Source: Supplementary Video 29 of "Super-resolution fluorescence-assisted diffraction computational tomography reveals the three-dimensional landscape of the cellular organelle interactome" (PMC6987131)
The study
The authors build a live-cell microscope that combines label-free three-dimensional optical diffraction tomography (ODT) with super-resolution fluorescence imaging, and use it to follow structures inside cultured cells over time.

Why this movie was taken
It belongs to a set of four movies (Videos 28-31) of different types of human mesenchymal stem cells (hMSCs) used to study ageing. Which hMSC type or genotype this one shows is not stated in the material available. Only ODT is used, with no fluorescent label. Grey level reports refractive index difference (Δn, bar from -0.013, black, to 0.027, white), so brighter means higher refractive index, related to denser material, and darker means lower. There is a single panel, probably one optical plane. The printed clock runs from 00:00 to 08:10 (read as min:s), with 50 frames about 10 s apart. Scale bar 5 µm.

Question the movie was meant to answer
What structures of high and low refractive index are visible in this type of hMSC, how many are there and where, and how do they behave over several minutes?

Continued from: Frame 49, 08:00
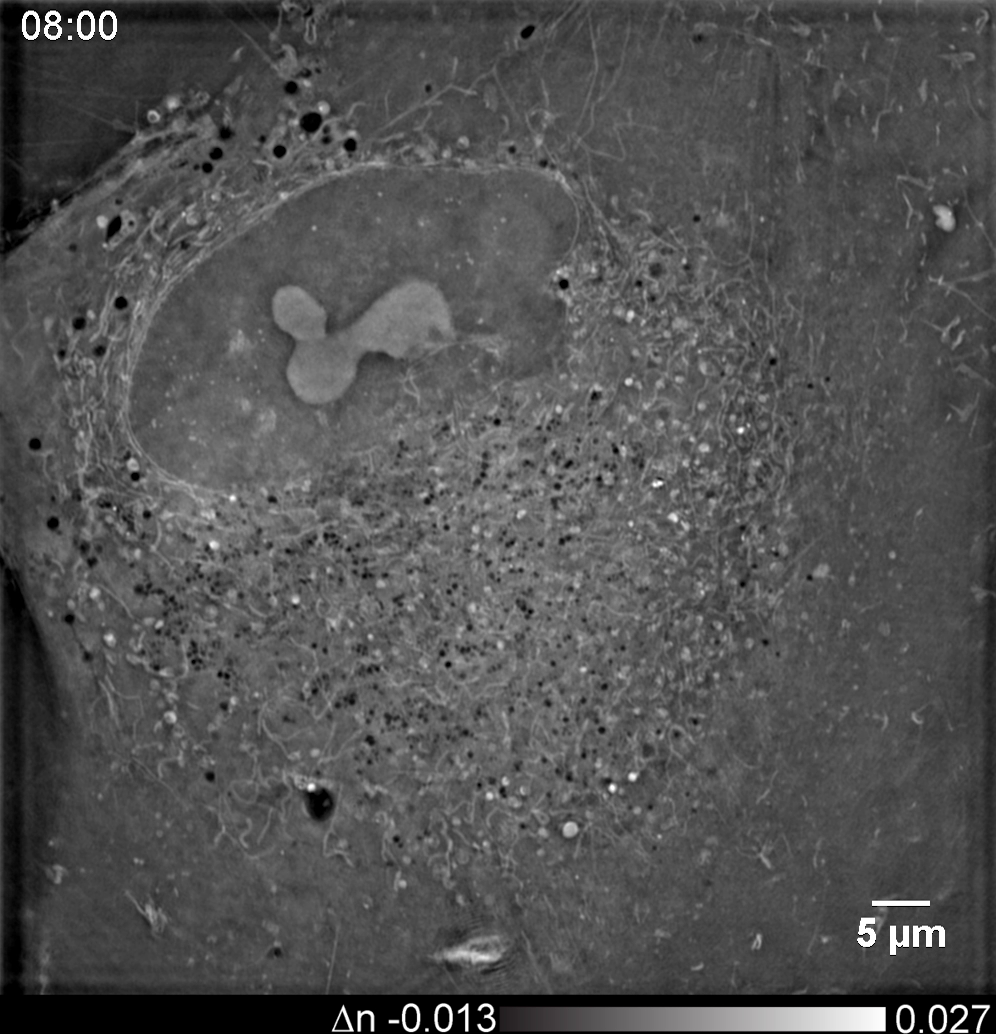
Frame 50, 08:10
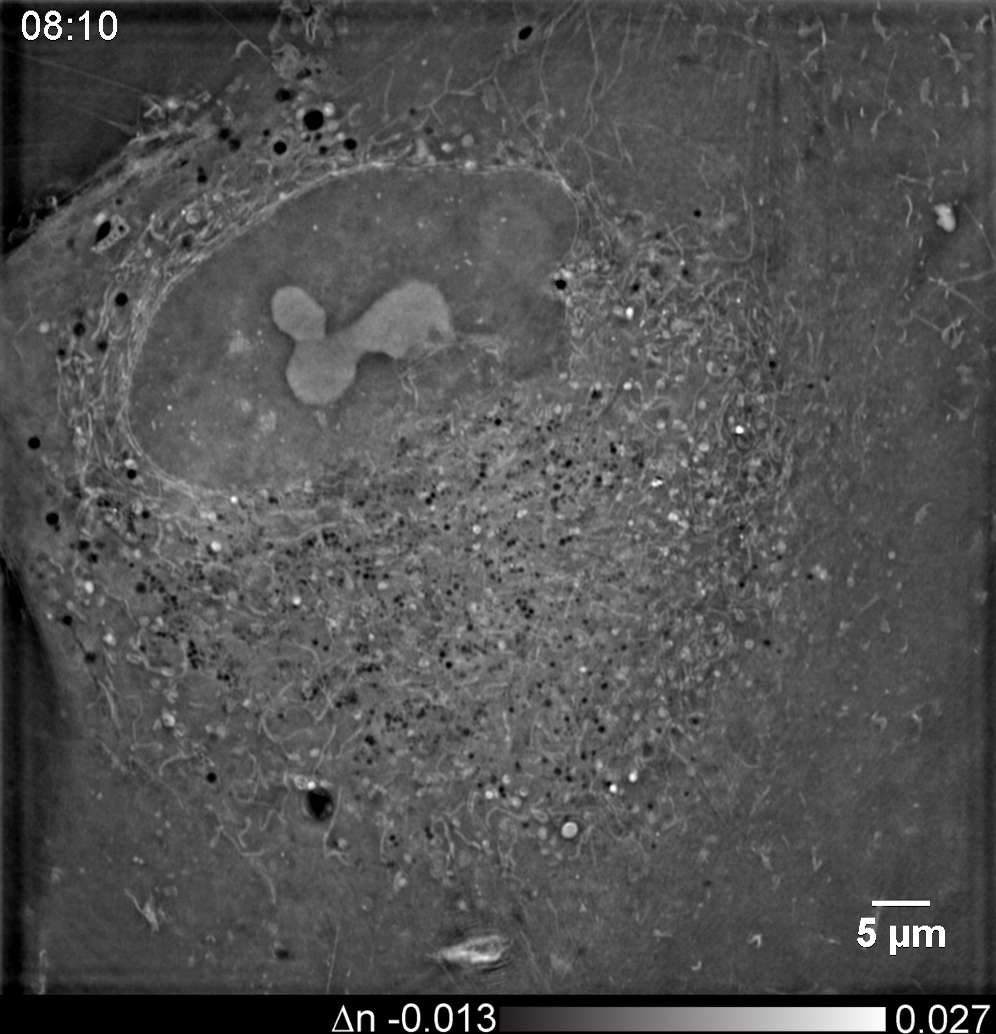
The cell keeps reshuffling vacuoles in this last 10 s. The two that lay about 1.5 µm apart between the angular vacuole and the upper large one no longer appear as that pair: dimmer bodies lie on either side of their former position, roughly 4 µm apart. If these are the same vacuoles, they separated without fusing; at this frame spacing I cannot be sure of their identities, and dimming suggests a shift in depth.

The angular vacuole and its dense-walled partner shift together by nearly 1 µm toward the cell edge, closing on the neighbouring dense granule. That strengthens the case for physical attachment and suggests the whole complex is pulled or pushed as a unit. The partner's small low-index spaces resemble a multivesicular or autolysosomal body, but this is a guess.

Both largest vacuoles, the mitochondrial threads, the small-vacuole field and the nucleolus persist. The cell ends with local vacuole traffic inside a stable architecture.

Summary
This mesenchymal stem cell keeps a stable architecture while its organelles move individually. Its nucleus and three-lobed nucleolus keep their form from 00:00 to 08:10; the nucleus drifts about 1.4 µm toward the nearby cell edge, and the concave part of that edge advances about 2 µm, so the cell slowly spreads there. Thread-like mitochondria bend and splay without general fragmentation.

Low-index bodies, probably watery endolysosomal vacuoles, form a persistent crowd of small ones beside the nucleus and a sparser, larger set near the edge. The larger ones move in short runs with pauses: about 3 µm in 70 s by 02:20, perhaps 5–8 µm by 03:30. Intermittent motor transport is likely, though no tracks are visible.

Two vacuoles probably fuse between 00:40 and 00:50, leaving one larger round body that stays single. Most encounters do not end so: a pair that met around 05:20 separated by 06:50, and another nearly joined at 07:50 was distinct at 08:00. A mottled perinuclear body darkened to 04:30–05:00 and then faded, probably passing through focus. The lower large vacuole was flattened at 06:10, tapered toward an attached mitochondrial thread until 07:20, and oval by 07:50.

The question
The movie answers this partly. High-index structures are one three-lobed nucleolus, abundant mitochondrial threads and dozens of bright granules, possibly lipid droplets or lysosomes. Low-index structures are roughly 550 detectable vacuoles in this plane, mostly submicrometre and beside the nucleus, with about twenty near 1 µm wide, mostly near the cell edge, and two of about 2 and 3 µm farther from the nucleus. The 00:00 frame shows this layout, and later frames show it persisting while individual vacuoles move, pause, meet, separate and, probably once, fuse. One probable plane makes exact counts impossible, 10 s spacing obscures identities, and no label confirms any compartment. Of the three companion hMSC movies, two show similarly spread cells with many vacuoles and one large nucleolus, and one shows a cell with far fewer vacuoles; with one cell each and types unnamed, none of this can be linked to hMSC type or age.

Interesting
First, the nucleolus is one large connected body throughout, in a nucleus almost 40 µm long. In replicative senescence, human fibroblasts go from typically 2–4 nucleoli to a single large one (PMC5456395), so this could reflect an aged state. The shape is clear, the meaning speculative. Fibrillarin staining, pre-rRNA labelling and p16 or p21 measurement across many cells would test it.

Second, the probable fusion at 00:50 joins bodies of about 0.8 and 1.1 µm into one of about 1.3 µm, close to their combined volume, while later contacts of similar bodies stay reversible. In other cells lysosomes either merge fully or exchange contents by brief "kiss-and-run" contacts (PMC8610251), so the reversible encounters here could be either exchange or mere crowding. I am fairly confident of the fusion, less so of the rest. Two-colour content mixing with faster volumetric imaging would decide.

Third, the angular vacuole tilts and shifts together with a dense-walled body, and the lower large vacuole stays in contact with dense granules and a thread-like mitochondrion while its profile shrinks from about 3.0 to 2.6 µm and tapers toward the thread. These contacts may be tethers that deform the vacuoles, and the lower one may also be losing fluid, but tilt or depth could explain the shape. LAMP1, LC3 and mitochondrial labels with whole-volume measurement and correlative electron microscopy would separate these ideas.

